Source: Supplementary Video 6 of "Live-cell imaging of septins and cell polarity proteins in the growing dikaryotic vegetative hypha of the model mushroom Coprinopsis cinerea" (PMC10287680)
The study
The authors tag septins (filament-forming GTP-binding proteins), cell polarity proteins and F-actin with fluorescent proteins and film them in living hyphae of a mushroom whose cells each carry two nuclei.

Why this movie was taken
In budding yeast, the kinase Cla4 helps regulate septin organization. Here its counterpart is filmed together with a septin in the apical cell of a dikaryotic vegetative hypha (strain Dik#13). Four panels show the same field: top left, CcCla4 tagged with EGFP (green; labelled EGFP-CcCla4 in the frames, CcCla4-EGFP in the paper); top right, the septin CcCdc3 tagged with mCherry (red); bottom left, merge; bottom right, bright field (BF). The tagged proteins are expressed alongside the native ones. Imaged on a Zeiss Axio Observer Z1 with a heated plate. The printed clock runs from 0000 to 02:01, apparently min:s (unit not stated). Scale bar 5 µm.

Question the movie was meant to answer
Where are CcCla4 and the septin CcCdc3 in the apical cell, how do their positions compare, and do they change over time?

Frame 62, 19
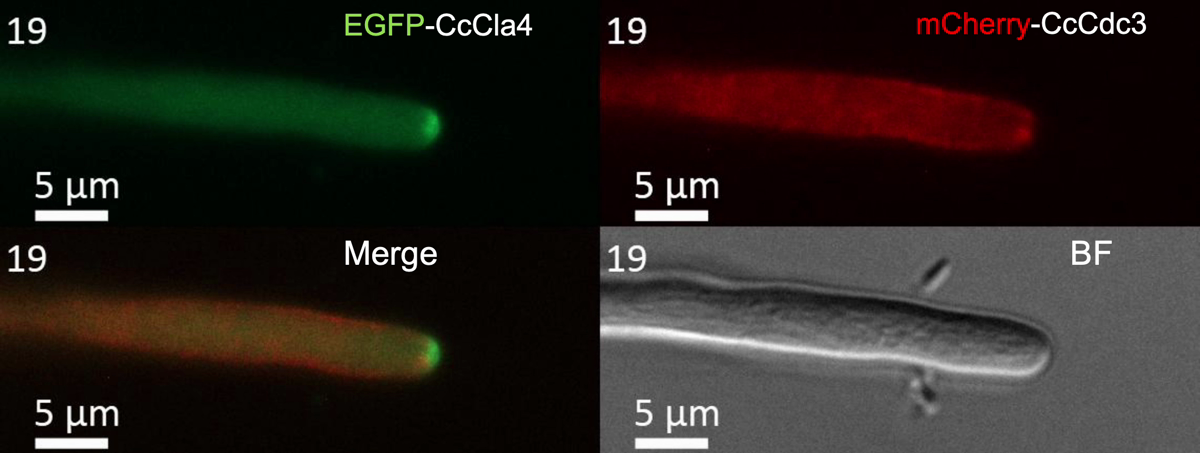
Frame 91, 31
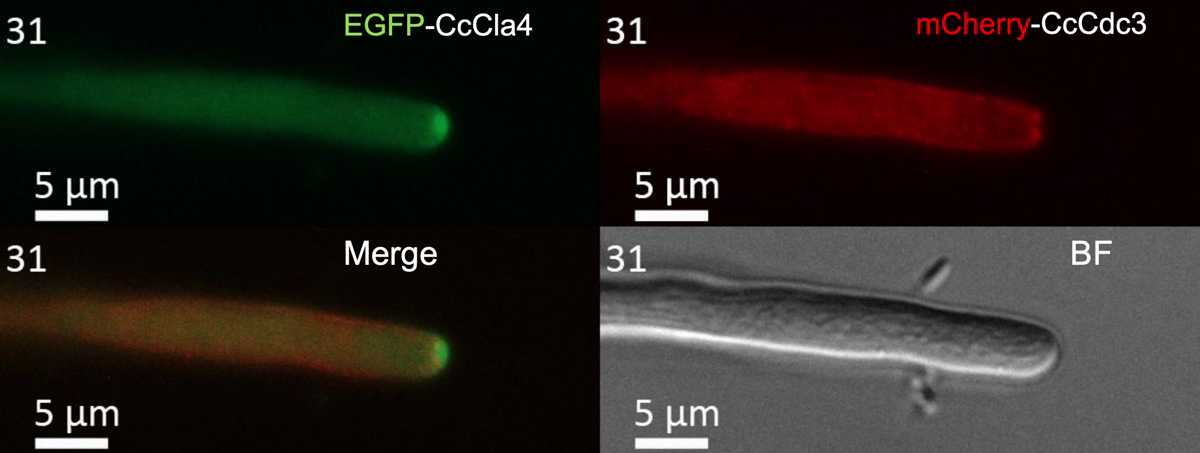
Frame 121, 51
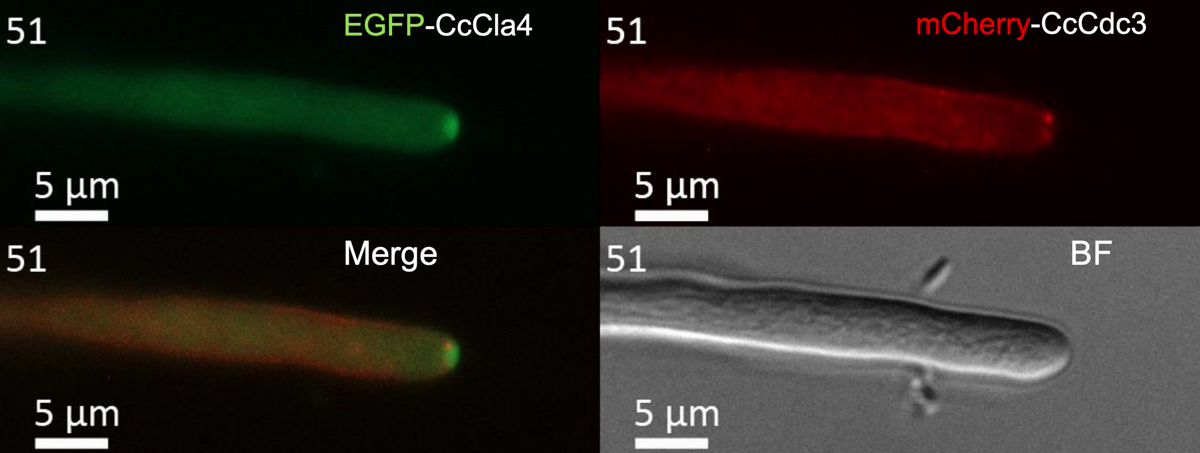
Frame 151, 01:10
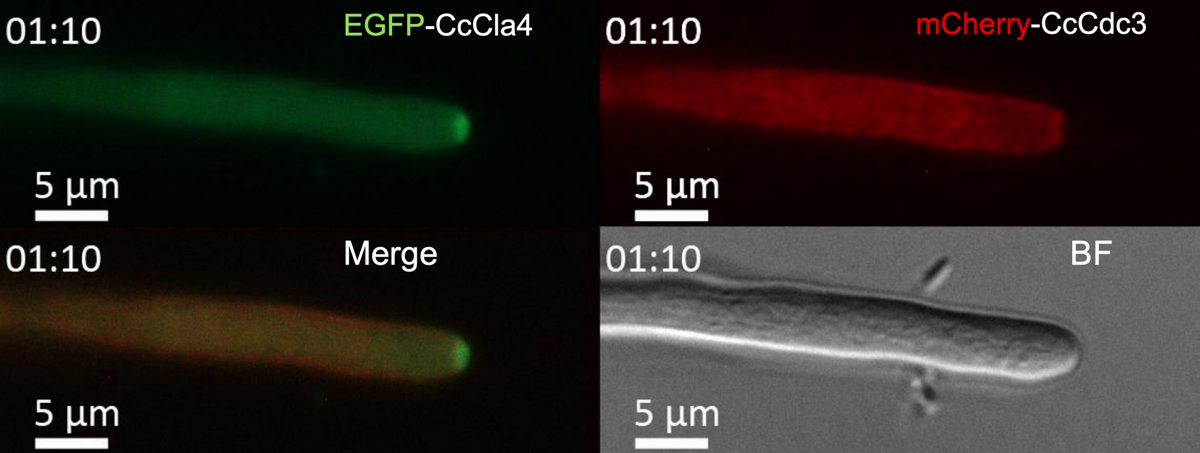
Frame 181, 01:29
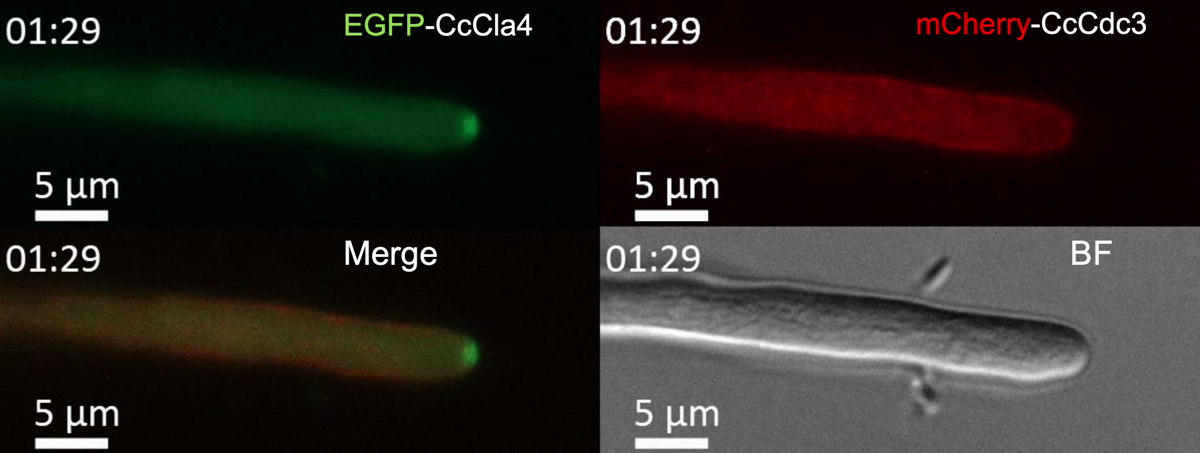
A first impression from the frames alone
Apical CcCdc3 assemblies come and go and switch flank under a continuous kinase cap. Seen in the frames: the strongest CcCdc3 focus is on one flank at 19 to 25. Both flanks are similar at 31 to 38, and the opposite flank dominates at 51 to 57. A band follows at 01:10, almost nothing at 01:29, and both shoulders again at 01:48. CcCla4 caps the apex and the tip advances throughout. Established: septins can polymerize and exchange at cortical sites marked by Cdc42, and collars are often described as stable. Inference: this could be an intermittent, travelling or rotating septin assembly that must be rebuilt as new membrane is inserted, rather than a fixed collar carried forward. One optical plane sampled about every 6 s cannot separate rotation, stochastic assembly and focus change, and cannot establish a period.

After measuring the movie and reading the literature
Septin collar at mushroom tip shifts sides
In one filmed mushroom hypha, the brightest part of the septin signal behind the tip moved once from one side to the other in about half a minute while the kinase cap stayed centred; whether septin really moved or the tip tilted in the focal plane is untested.

A growing hypha of Coprinopsis carries a kinase, CcCla4, over its apex and a septin collar just behind. The first reader said the collar's brightest part changes sides, fades and returns under a continuous kinase cap. Two limits come first. The deciding tests, z-stacks and a membrane marker, cannot be run on this file. And a clear flip or loss appears in 0 of 4 other usable movies.

In this movie the change is in the pixels. I reduced it to its 20 distinct images, 6.4 s apart, aligned them to the tip, and measured both shoulders against cytoplasm. The lower shoulder is brighter at 12 to 25 s, the two are nearly equal at 31 s, and the upper is brighter at 38 to 57 s. The index runs from -0.23 to +0.22; its spread, 0.116, is about twice that of the septin shaft (0.050 to 0.070) and four times that of Cla4 at the tip (0.030). The tip grows throughout at 2.1 um/min. This is one flip in one hypha.

The fade is less safe. At 76 to 95 s septin at the shoulders is near cytoplasm level, and at 82 and 89 s the Cla4 cap is 2.6 times cytoplasm. But bright-field sharpness is lowest at 70 to 89 s and correlates with septin signal (r = 0.50), and bleaching adds to it. The later return is faint.

The cause is untested. Local gain and loss of septin is slightly favoured, because one shoulder dims as the other brightens while Cla4 stays balanced. A constant patchy collar seen in one plane as the tip tilts is nearly as likely: the tip axis swings about 6 degrees, and the cap is thicker than the collar, so it is an imperfect focus control. A link to steering rests on one turn and is not significant after detrending.

In Movie 1 two septins share side differences at the tip (r = 0.54) but not on the shaft, so unevenness is real there. Its size does not exceed the shaft's, and the collar never vanishes in 67 samples.

The paper does not report switching. It calls the septin dome 'relatively stable' and Cla4 more fluctuating; in side balance this hypha shows the reverse. In budding yeast, septins are known to relocate at a growth site when secretion is weak. What remains new is a spontaneous side change at a hyphal tip, seen once, in a limited literature search.

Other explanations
1. A constant but patchy collar in one widefield plane with tilt or focus drift (about 40%). For: tip axis swings about 6 degrees from 31 to 76 s, so an out-of-plane bend is plausible; the collar is thinner than the Cla4 cap, so the cap is an imperfect focus control; Cdc10 dome looks patchy in 3D (Fig. 1g); sharpness minimum during the fade. Against: antisymmetric flip with Cla4 balanced; red shaft edge not blurred during the fade (0.094 to 0.117 at 76 to 95 s, against 0.072 to 0.100 up to 38 s; it correlates negatively with septin signal, r = -0.45, p = 0.04).

2. Rigid rotation (about 5%): no independent sign; one plane cannot exclude it.

3. Bleaching and noise (about 10%): part of the late decline; does not explain the flip.

4. Steering (a possible consequence, not exclusive): the tip turns toward the upper side as septin moves there. Green-mask angle r = -0.57, detrended -0.44, p = 0.054; red-mask r = -0.50, detrended -0.35, p = 0.13. One turn only: not established.

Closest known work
PMC3730058 (opened in passages), nearest: budding yeast. Septins feed back negatively on Cdc42; when exocytosis is suppressed septins chase the Cdc42 cluster and jump, and weak exocytosis gives transient ring opening and closure. Same: septins relocating at a polarity site. Differs: bud site, perturbed secretion, a moving Cdc42 cluster. Left as new, if real: a spontaneous side change of an apical hyphal collar behind a centred Cla4 cap during steady growth, seen once.

PMC3653863 (opened in passages): Neurospora germ tubes, apical septin collars and caps; no flank dynamics in the passages read.

PMC4371639 (abstract only): Candida tips, polarity complexes skewed on contact.

PMC12387980 (abstract only): Neurospora endocytic cap to collar, not septin.

PMC10287680: source paper, opened; calls the septin dome relatively stable.

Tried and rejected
Saturation: rejected for the main movie. Repeated frames: 234 collapse to 20 images. Independent image noise: rejected by shaft control and permutation. Shared focus loss: argued against by the Cla4 channel, but not excluded; bright-field sharpness is lowest during the fade. Periodicity: one swing in 121 s; negative autocorrelation at lag 5 (-0.69) is what one swing gives. First tip display cropped the lower flank and was redone. Green in Movies 2 and 3: clipped, unusable. Steering: one turn, not significant after detrending.

